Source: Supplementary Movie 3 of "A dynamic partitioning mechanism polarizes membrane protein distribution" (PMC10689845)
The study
The authors use live-cell imaging to ask how different classes of membrane proteins are distributed over the plasma membrane of Dictyostelium and mammalian cells as signalling activity changes from region to region.

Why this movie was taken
It is one of a series in which a lipid-anchored protein is imaged together with a PIP3 sensor. Here the protein is RasG, a small GTPase held on the membrane by a C-terminal prenyl group. Dictyostelium cells co-express GFP-RasG and PHCrac-mCherry, a PIP3 biosensor used to mark membrane in the activated or "front" state. The view is of the substrate-attached (ventral) surface; for such recordings the study used electrofused "giant" cells. Left panel: GFP-RasG; middle: PHCrac-mCherry (both inverted greyscale, darker means more signal); right: merge, RasG green, PIP3 magenta, overlap whitish. Clock mm:ss, 00:00 to 13:32, about 7 s per frame. Scale bar 10 µm.

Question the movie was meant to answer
How are RasG and the PIP3 sensor each distributed over the ventral membrane through time, and is there any spatial relation between them?

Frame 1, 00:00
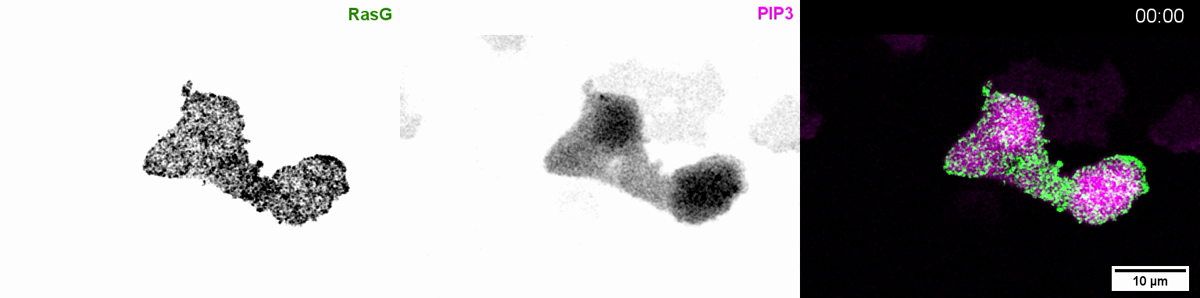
The system is the inner face of the Dictyostelium plasma membrane where it grips the substrate, a sheet that can sort itself into "front" and "back" states. In the front state, active Ras stimulates PI3K, which makes PIP3 from PI(4,5)P2; PIP3 recruits PH-domain proteins such as PHCrac and helps drive actin protrusion. PTEN on back-state membrane removes PIP3, and in other work these opposing activities make an excitable network that produces travelling waves on ventral membranes. RasG is held by its prenyl tail and nearby polybasic residues. GFP-RasG reports where the protein is, not whether it is GTP-loaded, so the movie asks whether the protein itself is sorted between the two states.

At the start, RasG covers the whole attached surface as a fine mottle, reaching the edges and small peripheral projections. PHCrac is concentrated in two broad lobes and weaker in the neck joining them, where RasG looks relatively dense. This hints at an inverse relation, but RasG is plainly present within the PHCrac-rich lobes too. The PHCrac signal fades softly outward, so it may partly be cytosolic sensor in thicker parts of the cell rather than PIP3 domains. Whether this is one fused cell or two touching cells is unclear.

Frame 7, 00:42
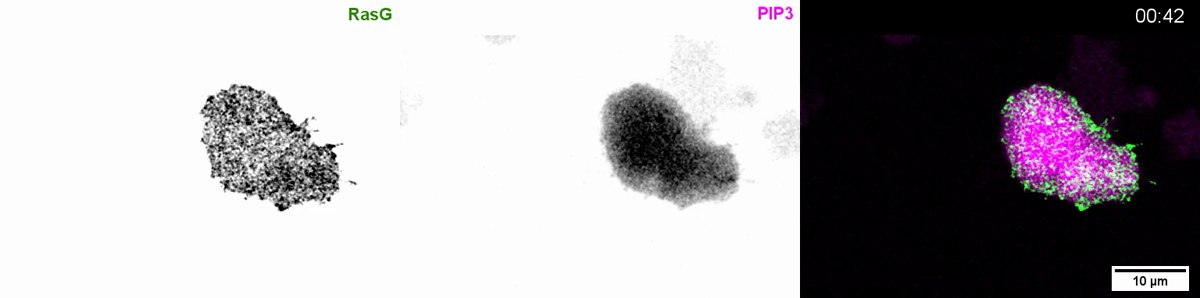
The cell is drawing in its low-PIP3 membrane and compacting into a single body. The side extension withdraws first, within about 20 s, then the neck shortens and the two PHCrac-rich lobes meet by 00:42, leaving PHCrac low only toward the rim. With no boundary left in either signal, one continuous cell now looks more likely than two touching ones. In other work myosin II is recruited to PIP3-poor, tail-like cortex (PMC3199247), and it probably drives this retraction. The far tip trails thin RasG-bearing strands from 00:21, probably retraction fibres left as adhesions release. Small sharp PHCrac spots, mostly bright in RasG too, sit in that lobe from 00:14 to 00:28, perhaps cups or folds.

While the neck lasts, RasG is about 1.3 times denser on the PHCrac-poorest membrane than under the lobes; once it is absorbed, the difference falls to about 1.2. The inverse relation is therefore present but modest, and RasG never leaves the PHCrac-rich area. The bright outer edge is not further evidence, because the evenly spread receptor cAR1 brightens the edge similarly in a companion recording. The merger could mean front-state membrane spreading, but rounding up would also bring more cytosolic sensor into view.

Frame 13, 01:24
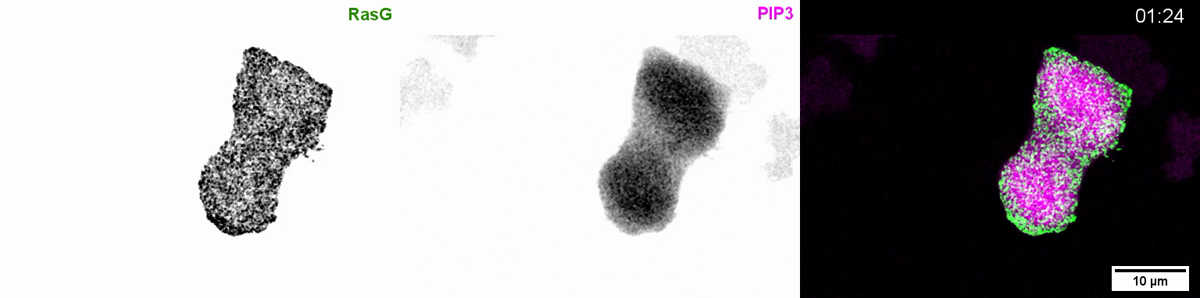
The cell abandons its old axis and stretches along a new one, roughly at right angles to it. The narrower end is drawn in until the cell is nearly round at 00:56, leaving a spiky, RasG-rich, PHCrac-poor fringe on that flank. From about 01:03 two opposite ends extend. The single PHCrac-rich area begins to divide by 01:10, and by 01:24 a PHCrac-poor waist joins two lobes. The fringe pulls in alongside this waist, leaving a few RasG-bearing remnants. Probably two protrusive ends are pulling apart while myosin II narrows the middle, although myosin is not labelled.

RasG persists across the waist and is again relatively enriched where PHCrac is low, so the inverse relation recurs in newly formed regions, though at 01:24 it is only about 1.2-fold. RasG also rims both extending ends, where PHCrac fades. The evenly spread receptor cAR1 makes the same rim in a companion recording, so this probably reflects membrane turning up at a thin edge rather than sorting. The narrow waist would hold less cytosolic PHCrac, so cell thickness remains an alternative to PIP3 loss there.

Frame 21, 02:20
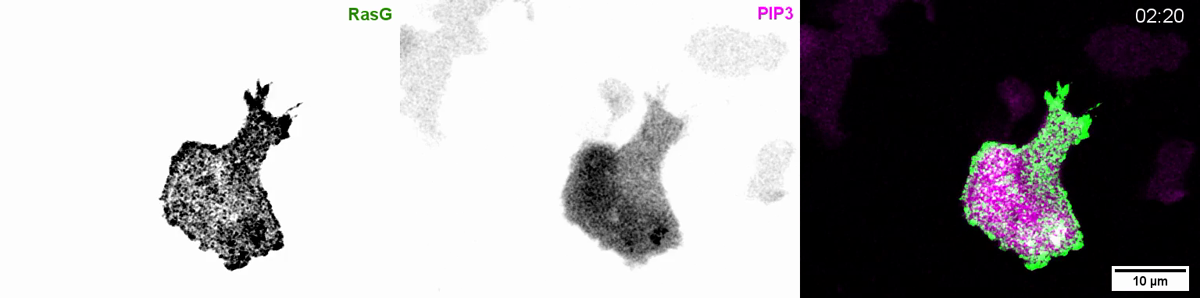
The cell resolves its two-ended state into one leading body and one tail. The upper lobe loses most of its PHCrac between 01:31 and 01:52 while still broad, with a last patch at its tip fading by 01:59. It then narrows into a tail ending in RasG-rich retraction fibres, as the lower lobe widens. One front probably outcompeted the other, and the losing end reverted to contractile back state; cytoplasm squeezed into the winning lobe could also shift the signal. A PHCrac-poor spot in the neck from about 01:38 to 01:59 may be an organelle excluding sensor, which would fit a cytosolic contribution to the low background.

RasG becomes densest in the tail as PHCrac falls, about 1.5 times its density under the PHCrac-rich body, the clearest inverse relation so far, although membrane bunching during retraction could also concentrate it. From 02:13, and strongly by 02:20, a small, sharply bounded PHCrac patch near the lower margin overlaps bright RasG. It is probably a nascent cup or fold. Stacked membrane would brighten both labels, as sharp PHCrac spots also do for the evenly spread receptor cAR1 in a companion recording, so it does not show that RasG tolerates high PIP3.

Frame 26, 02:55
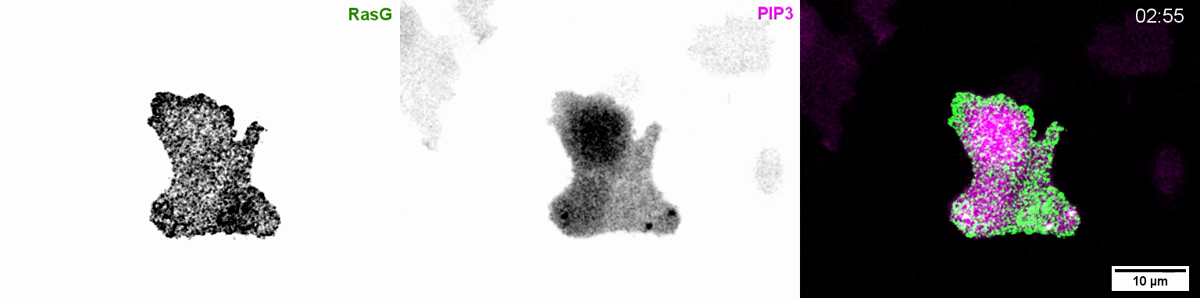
The cell repolarises almost in reverse: instead of continuing away from its tail, it pushes a new broad protrusion out beside it. From 02:27 this end advances while the opposite margin flattens and draws in, leaving two side lobes by 02:41, and the old tail keeps shrinking, shedding RasG-bearing strands. PHCrac gathers in the new lobe, while its advancing rim is PHCrac-poor and RasG-rich. Such a rim appears with the evenly spread receptor cAR1 too, in a companion recording, so it probably marks a thin, upturned membrane edge into which cytoplasm or PIP3 has not yet followed, rather than RasG sorting to the front.

By 02:55 RasG has thickened over a PHCrac-poor region at the base of one side lobe. This strengthens the inverse relation, because the region is neither tail nor rim, although closer apposition to the substrate could also brighten RasG. The sharp PHCrac patch shrinks, and by 02:48 to 02:55 small spots sit in both side lobes, overlapping bright RasG. They are probably local PIP3-bearing cups or folds, where stacked membrane raises both signals, and are not at the advancing edge.

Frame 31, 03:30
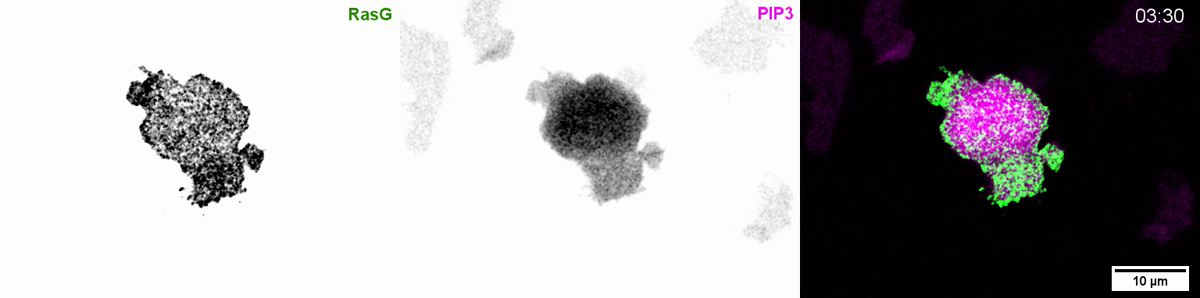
The cell commits to the new end, drawing its two side lobes into a single broad tail while the PHCrac-rich body widens from about 10 to 13 µm. The rear margin comes in further than the front moves out (about 4.5 against 3 µm), so rear contraction, probably by myosin II, contributes much of the shape change. One lobe narrows to a spike by 03:16, the other follows by 03:23, and RasG-bearing scraps remain behind.

The sharp PIP3 spots die out with their lobes, the last fading after 03:16. This fits front activity collapsing as the rear retracts, although macropinocytic cups closing or leaving the focal plane would look similar.

RasG is now dense throughout the PHCrac-poor tail, about 1.5 times its density under the body, the broadest inverse pattern yet. It also fills a PHCrac-poor projection beside the front, which lengthens, then shortens into a knob. The PHCrac-rich area remains rounded and soft-edged, but the tail sits at one fairly even low level, like earlier PHCrac-poor regions, with few intermediate values between tail and body. Two membrane states over a cytosolic baseline explain that better than a body that simply thickens, though thickness may still add to the signal.

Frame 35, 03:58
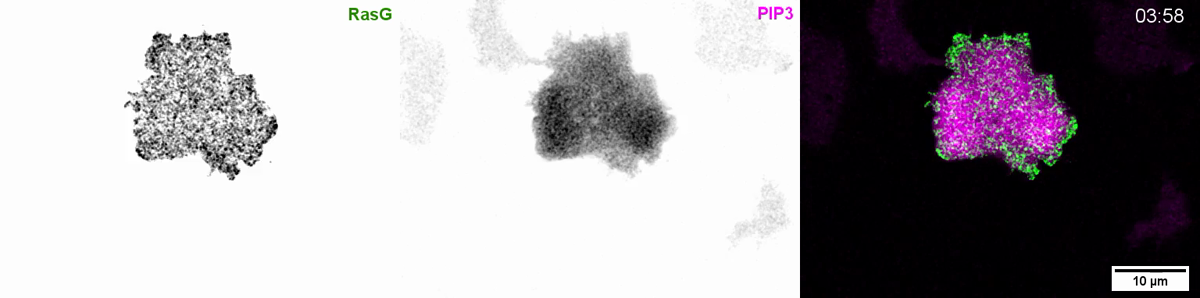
The cell spreads from a single compact body into three lobes, while the old tail is almost absorbed. A RasG-rich, PHCrac-poor bump appears at the front at 03:37 and widens. PHCrac fills in behind its rim by 03:44 to 03:51, as expected if a thin actin-driven edge advances first and cytoplasm follows. The older projection beside the front withers to strands, and two broad lobes bulge out flanking the tail remnant.

Between 03:51 and 03:58, PHCrac drops across the centre and front lobe but stays high in both side lobes. The commitment to one end noted at 03:30 was therefore short-lived. PIP3 may be falling centrally while two new fronts compete, but flattening would also thin the layer of cytosolic sensor.

RasG evens out as the dense tail shrinks, and shows no clear enrichment where PHCrac has just fallen, apart from patches along the margins. This weakens a strict inverse relation: RasG may respond slowly to PIP3 loss, or its density may partly follow retraction and edge geometry.

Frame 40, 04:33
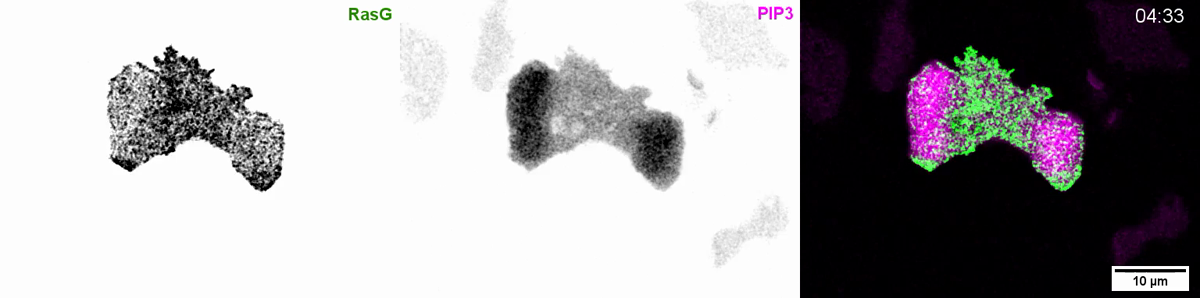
The cell sorts its ventral membrane into two opposed fronts with a broad back-like region between. The old front lobe loses out: its last PHCrac patch, still visible at 04:05, fades by about 04:12, and the lobe then becomes jagged and shrinks. The two side lobes pull apart, and the margin between them bows inward.

RasG now thickens across the PHCrac-poor centre from about 04:05 and is sparser in both lobes. This makes the missing enrichment at 03:58 look more like a delay than an exception, with RasG probably redistributing over seconds after PIP3 falls. The separation remains partial, since RasG persists inside the lobes and is dense at their lower tips.

PHCrac's firmer inner borders and near-uniform lobes favour real PIP3 domains more than before. The pale central spots are probably organelles excluding cytosolic sensor, so much of the weak central signal may be cytosol; thicker lobes could still contribute. A small PHCrac ring at one lobe's edge at 04:19 is probably a macropinocytic cup.

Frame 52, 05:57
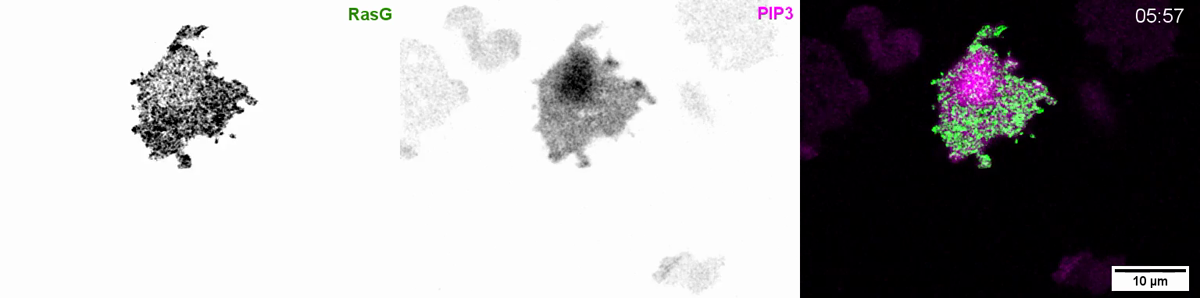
The cell shuts down both opposed fronts in turn and contracts, its attached area falling from about 305 to 200 µm², into one compact body with a single small PHCrac-rich patch. The larger lobe loses PHCrac from its lower half between 04:40 and 05:08. The smaller lobe pinches into a round knob, fades by 05:15, reaches background by 05:29 and is drawn in by 05:43. Local PIP3 was probably cleared by PTEN, letting myosin II contract the former front. Small sharp PHCrac spots sit at the lobes' margins as they fade, mostly bright in RasG too, probably cups or folds.

RasG fills in both places as PHCrac falls, rising by about 40% in the larger lobe and by a similar amount in the knob. In the larger lobe this happens while the membrane is still broadly attached, so bunching in a tail cannot easily explain it; in the shrinking knob, it might. This supports RasG redistributing within seconds to tens of seconds.

The surviving patch is soft-edged and lies further inside the margin, while the end beside it narrows to RasG-bearing strands. Here a thick dome of cytosol above membrane lifting off the substrate could raise PHCrac and lower RasG together.

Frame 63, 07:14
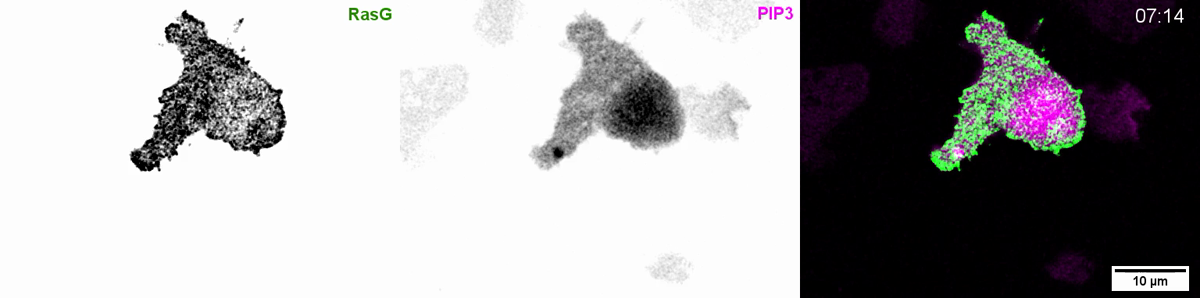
The cell turns its surviving PHCrac patch into a new front and steers it sideways. The patch enlarges and stretches along the cell by 06:25 while the opposite end extends into a RasG-rich stalk. From 06:46 the PHCrac-rich area shifts onto one flank, which bulges out by 07:00 and becomes a rounded lobe by 07:14. This could be PIP3 production spreading on one side as PTEN clears the other, or cytosol flowing into the growing lobe; the soft inner border still allows both.

The contrast is extreme at 06:11, when RasG under the patch is about half that elsewhere and the cell is near its smallest footprint. As the cell spreads again to 06:53, RasG under the domain nearly doubles without PHCrac falling much, so lifted membrane probably contributed earlier. It cannot be the whole story: RasG thickens across the attached membrane PHCrac leaves, most clearly between 06:46 and 07:14, and the inverse relation moves with the domain. The separation remains incomplete, because RasG is patchy within the lobe.

A sharp PHCrac spot appears near the stalk tip at 06:32 and persists to 07:14, overlapping RasG without spreading into a front. It is probably a macropinocytic cup or fold, where stacked membrane would raise both signals.

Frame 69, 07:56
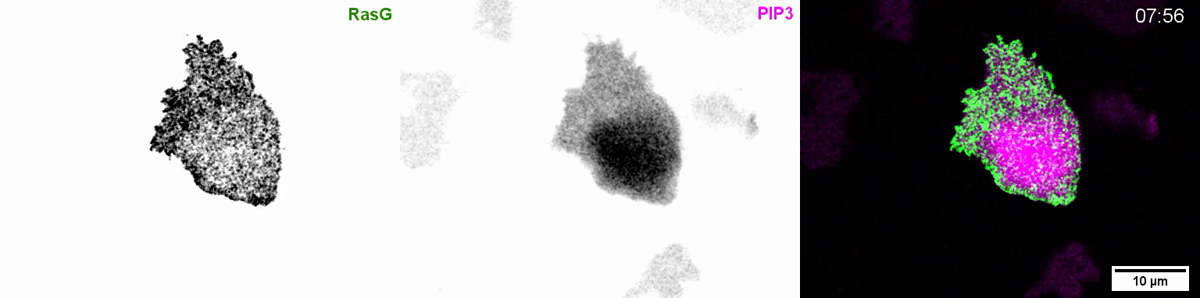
The cell makes the flank lobe its single dominant front and steers it round, absorbing the competing stalk. The lobe first pushes farther sideways; its stalk-side margin then bulges out at 07:28. By 07:56 the lobe has advanced roughly 7 µm along a new direction, while its earlier sideways tip draws back. Ras/PI3K activity probably spreads along one side of the front, although cytosol flowing into the bulge could carry the sensor too.

The stalk's PHCrac spot briefly looks double at 07:21, is gone by 07:28, and the stalk then shortens into a jagged fringe. Loss of PIP3 may have released it to contract, but a macropinocytic cup closing during retraction would look the same.

RasG becomes sparse across the enlarged PHCrac-rich area while staying dense in the PHCrac-poor rear, so the inverse relation follows the turning front. Between 07:28 and 07:42 the inner border is relatively firm across broad membrane, favouring a PIP3 domain, but it softens by 07:56. RasG still dots the domain and fills the PHCrac-poor leading tip.

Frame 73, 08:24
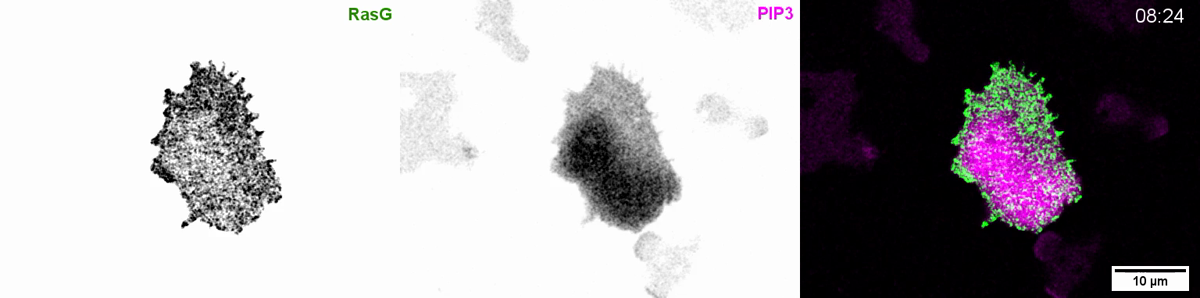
The cell keeps its single front but reshapes it: the PHCrac-rich area turns from a cap into an oblique band crossing the cell. The leading margin briefly forks at 08:03, the notch fills by 08:10, and the whole cell moves forward about 3–4 µm as its rear draws in. Meanwhile PHCrac spreads rearward along one flank and retreats from the opposite one, which becomes spiky. By 08:24 the margin is indented beside the band, but PHCrac remains continuous from end to end. PIP3 production probably spread along one side while PTEN cleared the other, although shifting cytoplasm could contribute.

RasG changes in both directions. It thins by about a third across the formerly dense flank as PHCrac arrives, and thickens by about 40% by 08:24 over the flank PHCrac leaves. Because both regions stay broadly attached, tail bunching cannot easily explain this exchange, which supports reversible redistribution of RasG with membrane state. Separation remains partial: RasG still dots the whole band, particularly its leading part. Its bright rim around the edge is also seen with the evenly spread receptor cAR1, in a companion recording, so it says little about sorting.

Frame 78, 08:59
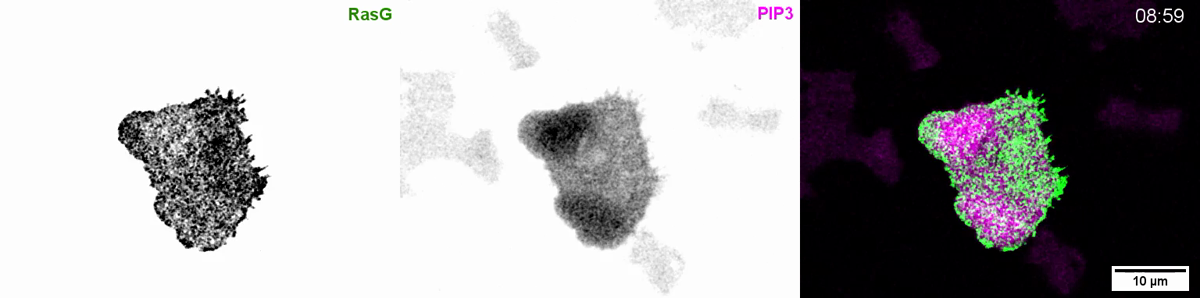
The cell splits its single front into two by clearing PIP3 from the middle. The PHCrac-rich band curves along one side and the leading end by 08:45 as the interior clears. By 08:52 it has broken midway. One end pushes out as a blunt lobe, the other stays as a weaker front, and by 08:59 the margin between them bows inward. Probably PTEN reoccupies the gap and lets its cortex contract while two excitable fronts persist.

A marginal band around a depleted interior favours real PIP3 domains, since a thick cell centre should hold more cytosolic sensor, although organelles could exclude some. A sharp PHCrac streak near the leading corner at 08:31 largely fades by 08:45, probably a short-lived ruffle or cup.

RasG thickens across the vacated interior and the corner PHCrac leaves, still attached membrane. It stays sparser in the new lobe's base but still dots both fronts, and the difference between PHCrac-poor and PHCrac-rich membrane is only about 1.3-fold at 08:59, so separation remains partial. RasG is dense at the lobe's PHCrac-poorer tip, but at such a thin edge an evenly spread receptor brightens as well.

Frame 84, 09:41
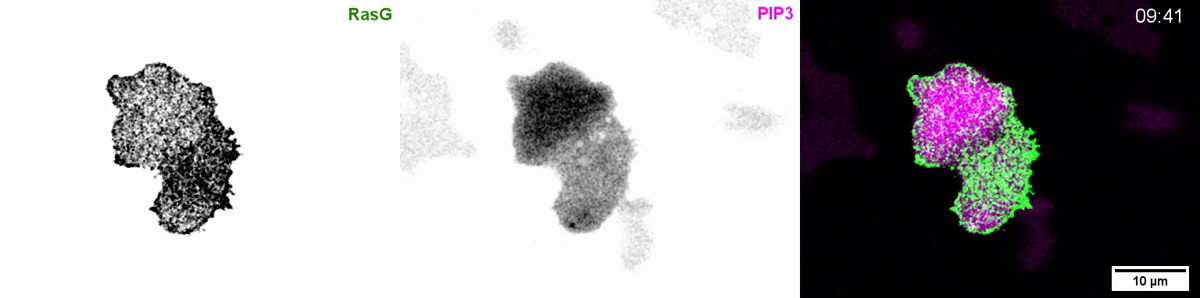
The cell resolves the two-front contest of 08:59: the upper front wins and the lower one dies out. The winner first stretches sideways behind a RasG-rich, PHCrac-poor tip. It then bulges out at right angles from 09:13, and the old tip is drawn in as the lobe broadens. The losing front shrinks from 09:06 and fades almost to the cell's baseline by 09:41, while the flank between them narrows into a bent, spiky tail. Probably the stronger front drew on shared activators while PTEN reclaimed the weaker one. A tiny PHCrac spot persists at its tip from about 09:13, perhaps a cup or internalised vesicle.

RasG now meets PHCrac along a fairly firm boundary across the cell, sparse in front and dense behind, one of the clearest separations so far and further support for a PIP3 domain. RasG also thickens where the losing front fades, though contraction may contribute. Small areas beside the boundary are low in both, so the signals are not strict complements; RasG may lag there, or membrane may lift.

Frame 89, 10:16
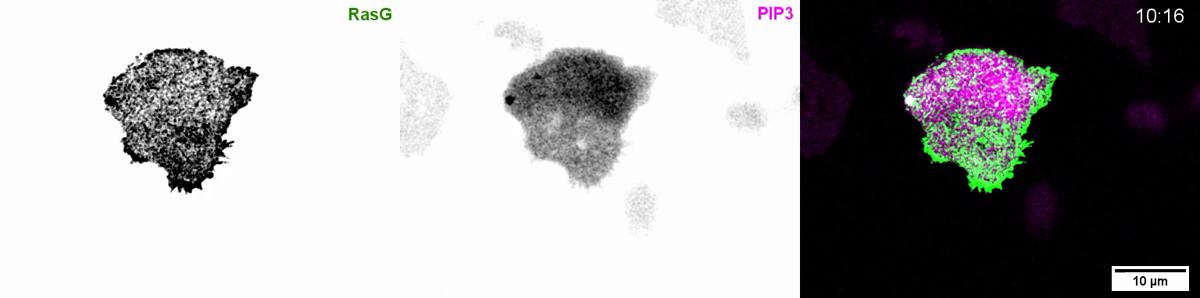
The cell consolidates around the winning front and hauls in its losing tail, turning from a bent body into a broad fan. The rear retracts about 6 µm while the leading margin gains only about 2 µm, and the PHCrac-rich area widens from roughly 12 to 18 µm. Rear contraction, probably by myosin II, again seems to do much of the work. RasG becomes densest at the blunt, spiky rear, where bunching may contribute.

The front's lower flank loses PHCrac between 09:48 and 10:02. This membrane is briefly low in both signals, then RasG fills it by 10:09 to 10:16 while it stays broadly attached. That order supports the lag suggested at 09:41 over lifting, with RasG following PIP3 loss by several seconds.

By 10:16 the boundary is softer, with more RasG on the side of the front where PHCrac weakens. A RasG-rich, PHCrac-poor corner juts from the opposite side. The tail-tip spot is gone by 09:55; new sharp PHCrac patches from 10:02 overlap RasG at the front's edge, probably ruffles or macropinocytic cups.

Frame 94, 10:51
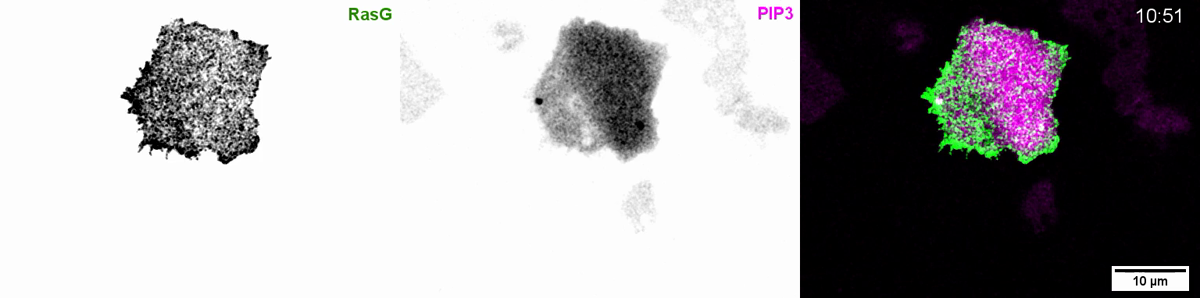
The cell turns its front through roughly a quarter circle, so the PIP3 domain that capped one end at 10:16 now runs down one side. The side where PHCrac was already weakening loses it between 10:23 and 10:44, while the opposite side gains it, spreading into former rear membrane and bulging out by 10:30. PIP3 production probably spreads along one flank as PTEN clears the other. The old leading end also advances about 4 µm: a RasG-rich, PHCrac-poor bump leads at 10:23, and PHCrac fills in behind it. The old tail flattens and withdraws, leaving brief RasG-bearing strands.

RasG thins where PHCrac invades and thickens across the vacated flank, which becomes spiky by 10:51. Membrane inside that flank is low in both at 10:37 to 10:44 before RasG fills much of it, again supporting a lag. RasG still dots the front and rims its edges.

One sharp PHCrac spot remains at the flank's tip after that membrane turns back-like, making a transient ruffle less likely than a cup or internalised vesicle.

